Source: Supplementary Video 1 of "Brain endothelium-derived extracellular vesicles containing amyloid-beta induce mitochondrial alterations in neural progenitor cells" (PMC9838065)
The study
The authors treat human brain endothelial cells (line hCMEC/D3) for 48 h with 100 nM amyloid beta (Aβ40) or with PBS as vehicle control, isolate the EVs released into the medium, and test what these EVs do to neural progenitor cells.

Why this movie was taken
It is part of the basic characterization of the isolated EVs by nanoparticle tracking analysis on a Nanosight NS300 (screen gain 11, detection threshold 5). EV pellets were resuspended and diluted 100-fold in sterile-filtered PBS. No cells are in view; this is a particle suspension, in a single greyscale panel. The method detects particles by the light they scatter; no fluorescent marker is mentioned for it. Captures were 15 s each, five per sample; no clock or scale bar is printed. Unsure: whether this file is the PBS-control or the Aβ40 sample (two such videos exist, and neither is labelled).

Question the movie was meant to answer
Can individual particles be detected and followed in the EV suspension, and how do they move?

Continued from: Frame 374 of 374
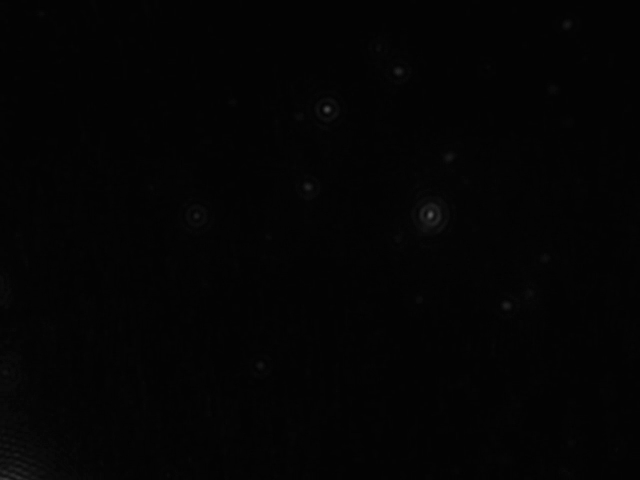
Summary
Brain endothelial cells release membrane vesicles that can carry signals to neighbouring cells. Here the vesicles, with any co-isolated particles, are suspended in cell-free PBS, so only collisions with water molecules and fluid flow move them. Times assume one 15 s capture.

At 2.0 s, about twenty well-separated particles scatter light very unequally. From then to the end a nearly steady drift carries them up and to one side while each takes independent Brownian steps. Between successive frames random steps are several times larger than the drift; the two become equal over roughly 0.8 s, which is why short intervals look random and long ones look directed. The strongest early scatterer flares and dims, and its core briefly doubles at 2.2 s, 3.1 s and 5.2 s and again until about 11.4 s. Close neighbours meet and separate: one pair merges at about 6.3 s and has opened by 9.6 s, and another crosses at about 13 s. An early strong scatterer low in the field fades almost to nothing by 9.5 s, then brightens within a second to become the strongest of all. In the last 0.4 s, random steps dominate again because the interval is short.

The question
The movie answers this partly. Individual particles can be detected and followed: they are sparse at frame 50, and one can be tracked for more than twelve seconds, through a long dim spell (frames 200–241). They move by Brownian diffusion on top of a shared drift. Random, even opposing, steps stand out at frames 75–87 and 364–374, and drift stands out at frames 130–149 and 200–241. Tracking is limited by exits from the field (frames 114–126 and 183), flicker, and overlapping pairs (frames 158–200). The movie does not give sizes by eye, show that the particles are vesicles, or reveal whether the parent cells received Aβ40.

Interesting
First, the early strongest scatterer's doubled core (frames 55–285) could come from one loose assembly of vesicles or protein, perhaps formed during pelleting. The two cores always lie about one ring spacing apart while their axis turns, as expected from interference within one object, and the object diffuses more slowly than most particles. Confidence is moderate for one extended object and low for what it is made of. Cryo-electron microscopy, gentler isolation and further dilution would test this; in Aβ40 samples, amyloid labelling could look for aggregates.

Second, some particles flicker from frame to frame while their neighbours stay steady, and their changes are unrelated (frames 87–130), so laser flicker is unlikely and some particles may be irregular and tumbling. I am confident of the flicker but unsure of its cause. Faster imaging, depolarised scattering and spherical beads would help, and detergent would show whether the flickering particles have membranes.

Third, one faint particle outpaces the strongest scatterer (frames 282–364), diffusing about twice as fast, and across the tracked particles fainter ones tend to diffuse faster. This suggests a mixture of sizes, perhaps including small vesicles and non-vesicular particles. Confidence is moderate to high for mixed sizes and low for identity, because brightness also depends on position in the beam. Long drift-corrected tracks, size fractionation, and CD9, CD63 or CD81 labelling would test this.

